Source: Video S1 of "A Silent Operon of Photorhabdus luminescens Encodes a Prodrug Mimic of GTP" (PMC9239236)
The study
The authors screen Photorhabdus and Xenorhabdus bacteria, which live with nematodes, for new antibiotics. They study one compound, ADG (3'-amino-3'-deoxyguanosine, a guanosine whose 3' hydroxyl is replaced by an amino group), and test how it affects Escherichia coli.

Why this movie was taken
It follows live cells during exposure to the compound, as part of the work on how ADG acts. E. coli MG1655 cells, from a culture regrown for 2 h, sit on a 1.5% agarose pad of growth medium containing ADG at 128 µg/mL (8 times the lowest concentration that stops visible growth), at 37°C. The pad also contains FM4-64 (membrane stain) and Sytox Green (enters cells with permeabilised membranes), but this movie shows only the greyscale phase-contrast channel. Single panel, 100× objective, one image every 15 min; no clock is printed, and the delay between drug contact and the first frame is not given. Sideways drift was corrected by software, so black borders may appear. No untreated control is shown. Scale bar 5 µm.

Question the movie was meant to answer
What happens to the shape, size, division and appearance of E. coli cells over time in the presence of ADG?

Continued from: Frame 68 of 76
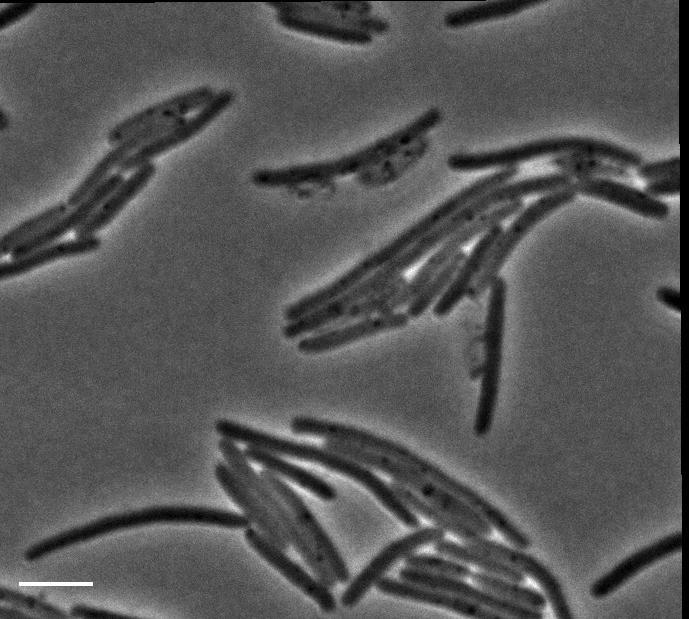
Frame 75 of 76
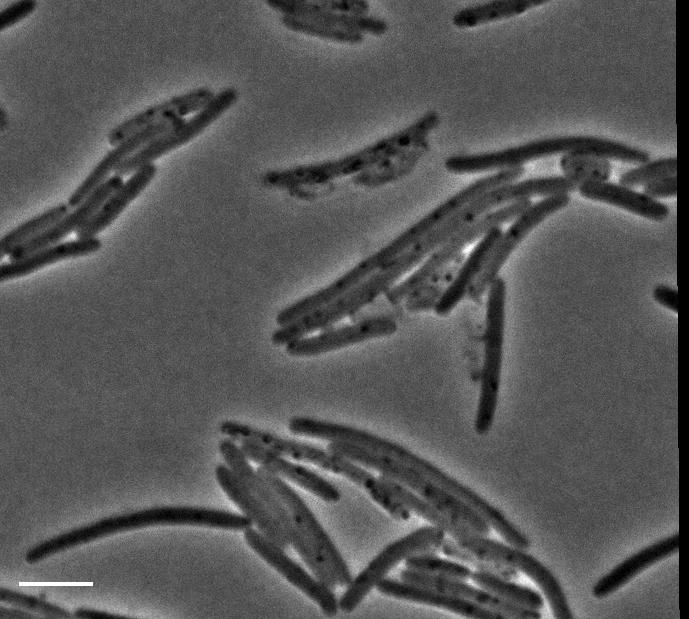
Failure of the envelope is spreading among the arrested cells, now 18.5 hours after the first frame, and it takes at least two forms. The isolated filament and the upper-left rod of the lower group lost density without swelling over the first hour or so, leaving thin, ragged, speckled remnants, so their soluble contents probably leaked out. The lower-group rod became ragged first at its inner end, suggesting a local breach. In the lower-right group, rods under the bowed outer cell also paled to faint, speckled remains within about an hour while the rods beside them stayed dark.

Other cells lose rod shape. Beneath the long filament right of centre, the speckled body rounded up smoothly, leaving clear space where the ends of its rod had lain: a membrane probably still encloses its cytoplasm where the wall has weakened. In the central group, one cell swelled into a rounded mass, then vanished within 15 minutes, leaving a gap, as expected if it burst osmotically. In beta-lactam-treated E. coli, wall defects likewise let the membrane bulge before it bursts [PMC8372035], but here this comes many hours after growth stopped.

The lone rod and many neighbours remain dark and undivided. This late, uneven lysis still fits secondary death, but prolonged pad conditions cannot be excluded.

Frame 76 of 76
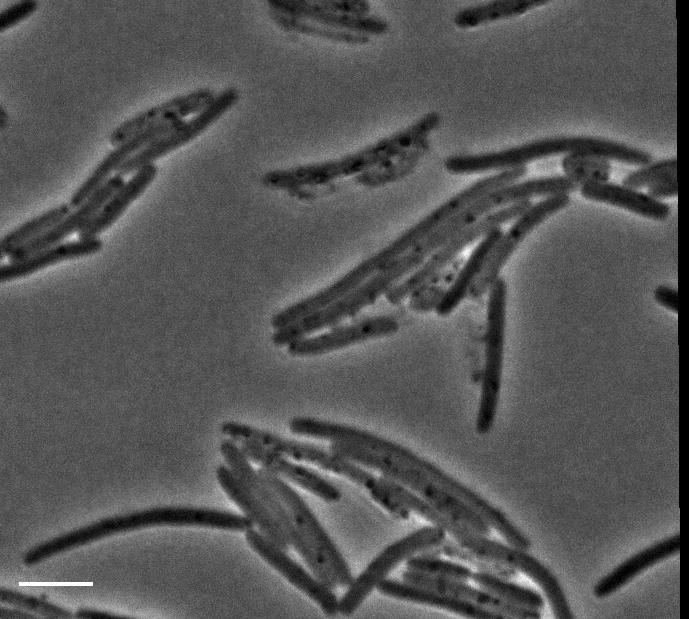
Envelope failure is still claiming single cells while their neighbours hold. The lowest rod of the topmost group, already paler and speckled at the start of these last 15 minutes, lost most of its remaining density and narrowed to a pale strip, which fits leakage of its cytoplasm over about half an hour or less. In the central group, a long rod's lower edge became scalloped and paler, probably as its wall and membrane broke down locally, and the speckled remains beside the short dark rod thinned further. The rounded body beneath the long filament persists, supporting the idea that a membrane still encloses it.

The lone rod near the scale bar and many others remain dark, rod-shaped and undivided after 18.75 hours. The movie thus shows division stalling within the first hour, elongation fading over about four hours, then arrest and late, patchy death. That order fits declining biosynthesis, possibly from impaired RNA synthesis, with lysis secondary. Without an untreated control or a direct transcription measurement, it cannot establish ADG's target, nor whether the dark cells are alive.

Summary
An E. coli rod enlarges by inserting wall along its sides and divides by FtsZ-directed septation, both fed by continuous RNA and protein synthesis. ADG lacks the 3' hydroxyl needed to extend RNA, so it could starve both, but this movie does not measure transcription.

In the first 15 minutes the cells lengthened by about 25 to 45% and some finished dividing. After that I saw no clear division. Elongation continued at constant width but slowed to about 4 to 10% per interval by 1 h, and most cells were near arrest by 4.25 h. The lone rod near the scale bar went from about 6.7 to 13 µm by 1 h and 17 µm by 3 h. By 6.75 h several cells had shortened slightly and dense specks stood out. Sudden shrinkage with darkening hit single cells at about 8.5 to 9 h, 12 h and 14.5 h; in the last, the dark contents parted inside the rod. Some shrunken cells later paled and re-lengthened. Loss of cytoplasm was clear by 15.25 h. Rounding and bursting followed from about 16 h, while many cells stayed dark at 18.75 h.

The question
The movie answers it clearly as description. With ADG present, cells stop dividing early and become undivided filaments of ordinary width (frames 1 to 5), then arrest (frame 18). They later become speckled and some shrink (frames 28 to 62). A minority lose density, become ragged, round up or burst (frames 62 to 76).

Attribution to ADG is only partial. There is no untreated control, drug contact began before frame 1, and long pad incubation could contribute to the late changes. The early order fits declining biosynthesis better than direct wall attack, but does not identify a target. Retained density does not prove viability.

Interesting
1. Sudden shrinkage preceded loss of density by hours in the hanging cell and the short rod beside the isolated filament. A third rod, in the upper-left group, shrank by about 13%, then regained nearly its full length without lysing by the end. The largest loss, about 25%, exceeds the roughly 10% by which turgor stretches the wall [PMC8418109], so cytoplasm probably withdraws inside the wall and can refill it. I am confident of the order, less so of the mechanism. One-minute imaging with a membrane-potential dye, a wall label, cytoplasmic GFP and the Sytox channel would test it.

2. The dense specks appear during arrest, stay fixed in place and outlast the cytoplasm. They could be protein aggregates, RNA-protein condensates or polyphosphate; mature aggregates in starving E. coli are reported as phase-bright [PMC8406143], unlike these. I am confident they persist, but unsure what they are. IbpA-GFP, polyphosphate staining and a *ppk* mutant would separate these.

3. Neighbours on the same pad differ greatly: in the hanging pair one rod disintegrated while the other stayed dark, and elsewhere remnants were either ragged or rounded. Drug activation, wall repair or hydrolase activity may vary between cells. The heterogeneity is clear, its cause a guess. Lineage tracking with a transcription reporter, washout to test regrowth, hydrolase mutants and drug-free pads would help.

